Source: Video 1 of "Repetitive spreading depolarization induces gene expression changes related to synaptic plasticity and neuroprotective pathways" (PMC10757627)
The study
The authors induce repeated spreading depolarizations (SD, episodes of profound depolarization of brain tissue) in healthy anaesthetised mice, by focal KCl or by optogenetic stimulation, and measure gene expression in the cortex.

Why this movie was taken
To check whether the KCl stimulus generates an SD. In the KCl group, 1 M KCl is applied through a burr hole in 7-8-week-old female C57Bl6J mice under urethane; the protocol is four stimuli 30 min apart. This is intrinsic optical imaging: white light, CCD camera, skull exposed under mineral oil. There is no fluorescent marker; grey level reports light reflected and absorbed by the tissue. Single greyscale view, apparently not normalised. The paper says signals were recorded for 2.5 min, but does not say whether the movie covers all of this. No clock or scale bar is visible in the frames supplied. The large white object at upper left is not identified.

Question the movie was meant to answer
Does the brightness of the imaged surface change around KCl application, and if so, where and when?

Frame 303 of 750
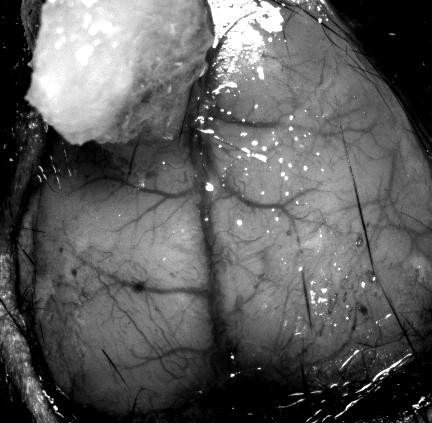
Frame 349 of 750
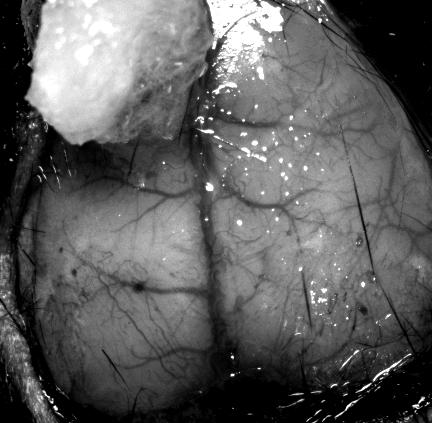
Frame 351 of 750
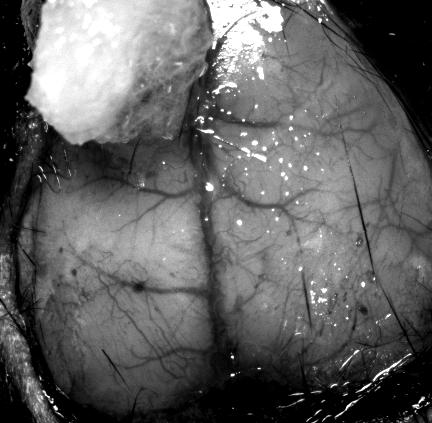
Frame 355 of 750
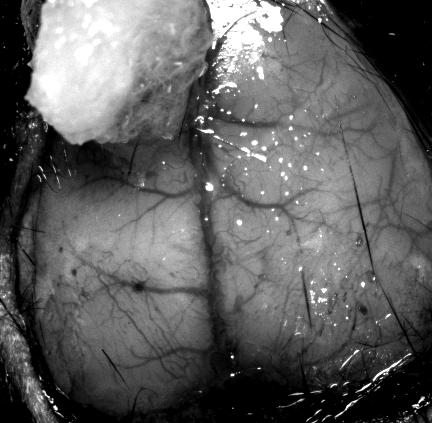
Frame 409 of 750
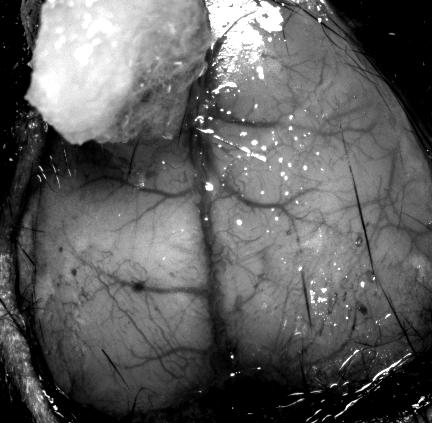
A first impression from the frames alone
Dark phase starts near the midline, in cortex reached later and paled less, not where the wave passed first. Seen: lateral cortex behind the anterior vein is about 20% paler by frame 303 and still about 3% above baseline at frame 697. Medial cortex is reached later, pales only about 8-9%, falls below baseline from about frame 560, and is 11-13% below by frame 749. Local time from front passage to darkening is therefore much shorter medially, and the dark phase does not follow the order of invasion. Inference: paling and darkening probably have partly separate causes, such as constriction plus swelling against refilling or deoxygenation. Regional arterial supply (anterior cerebral territory near the midline, middle cerebral laterally) could set how soon blood returns. Alternatives: an added pale component laterally masks the same darkening, or uneven side light and skull glare distort the percentages.

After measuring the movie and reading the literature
Pale phase after brain wave shortens toward midline
In two movies of mouse cortex, one per mouse, the paling that follows a spreading depolarization lasted less time near the midline than further out, so midline cortex often darkened first although the wave reached it later; the cause was not tested.

The test that would settle the cause could not be run: these are white-light movies without flow, oxygen or electrical recording, no sham movie exists, and there is one event per stimulus.

When a spreading depolarization crosses mouse cortex, tissue usually pales and later darkens as blood returns or loses oxygen. Does darkening simply follow the wave? In the KCl movie, not across the hemisphere. Lateral cortex is up 21.6% at frame 303 and returns to baseline only near the end. The strip beside the sinus is reached later, pales about 10%, returns at frame 563 and ends about 12% below. In same-row comparisons where medial cortex was invaded later, it darkened earlier in 186 of 208 pairs by steepest fall, within 110 pixels of the sinus. Within the medial strip, however, darkening does follow the wave from front to back.

Artefacts do not explain this. The image does not move, the matching strip across the sinus changes by less than 2% and the darkening stops at the sinus. Two brightenings near frames 350 and 420 spoil lateral peaks, and the object's dimming face may add shade nearby.

A larger lateral pale component could mimic late darkening, and part of the evidence favours that: the first ten points of decline show no gradient in this movie, nor does steepest fall when all bins are used. But pale duration scaled to each bin's own peak still lengthens away from the midline in 14 of 14 rows.

The second movie, another mouse started with light, agrees on that point: 16 of 16 rows. Reversed order repeats less well, in 374 to 487 of 596 pairs and only 52 to 165 of 233 in the medial half. So the finding common to 2 of 2 movies is a shorter medial pale phase, not a universal reversal. Distance from the source also matters: with it controlled, midline distance keeps partial correlations of 0.43 to 0.93, but in the KCl movie source distance is the stronger correlate of steepest fall.

What is seen is the gradient. Earlier refilling near the midline is my preferred cause, at about even odds; arterial territory has no special support, and a shorter depolarization there fits too. Supplementary Figure 1B shows the dark patch without comment; the other supplements and Figure 6 do not treat it. The nearest paper opened maps uneven propagation in mice, not pale duration by position. Speckle and multiwavelength imaging with medial and lateral DC electrodes, and a medial source, would decide.

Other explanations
1. Same time course masked by a larger lateral pale component (about 25%). For: in the KCl movie the 10-point fall has no gradient and zero lag rises with amplitude (rho 0.90, partial 0.49). Against: duration scaled to own peak still lengthens laterally in 14 of 14 and 16 of 16 rows; steepest fall in 13 of 14 and 16 of 16.
2. Distance from the source or late arrival (sole cause about 15%, contributor likely). For: source-distance partials -0.65 (KCl steepest), -0.84 (KCl zero), -0.40 (optogenetic steepest), up to -0.77 in the medial half of Video 2. Against: midline distance keeps partials of 0.43-0.93 with source distance controlled. Source positions were estimated by eye.
3. Depolarization shorter or shallower near the midline (about 30%, may coexist with a vascular cause). For: late, weak front there in both movies. Not testable without DC recording.
4. Lighting, glare or the object (about 10%; may add to depth nearby). For: the object's inner face dims 15%, light steps hit laterally. Against: change stops at the sinus, mirror strip -1.8%, medial cortex pales less but darkens more, and Video 2 agrees.
5. A second wave from the midline (about 5%). For: dark edge moves laterally in the KCl movie. Against: no second paling front seen, and no such outward wave stands out in Video 2.

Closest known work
Nearest opened: PMC7393358 (passages), KCl and optogenetic CSD in mice by laser speckle. Same: both stimuli, multiphase hemodynamics (first wave triphasic, later biphasic), uneven spread. Differs: analyses propagation angle. Left as new: duration of the pale phase by mediolateral position. Also opened in passages: PMC8752088, mouse CSD with HbT fall, rebound and sustained reduction, so pale-then-refill is ordinary; no medial-lateral lag in the passages. PMC9714680, rat Doppler, triphasic blood volume, average durations only in the passages. PMC9110749, ischemic SD with vasoconstriction and deoxygenation; no mediolateral order in the passages. PMC10676372, partial-depth SDs in rat barrel cortex, electrical; a lead for rival 3. Ayata 2004 (mouse hypoperfusion) is known only from its citation in a check. All ten searches were used; absence from print is weakly tested.

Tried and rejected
Motion: at most 0.05 px. Baseline choice: zero crossings move at most 4 frames, except lateral cortex, which crosses at 747 with one baseline and not with the other. Opposite hemisphere drift: too small. The 4% arrival map failed laterally because lighting steps trip it; half-rise used. Zero crossing alone was rejected as pedestal-sensitive; added 10-point fall, steepest fall and half-maximum duration. Of these, the 10-point fall shows the gradient in Video 2 (rho 0.89) but not in the KCl movie (0.00), and steepest fall shows it in the KCl movie only within 110 px. My first draft's statement that reversal beats arrival generally was narrowed: in the medial half of Video 2 reversal holds in only 52-165 of 233 pairs, and source distance has an effect of its own. My first draft also said that source distance was argued against; it is not excluded as a contributor. One script failed on syntax.

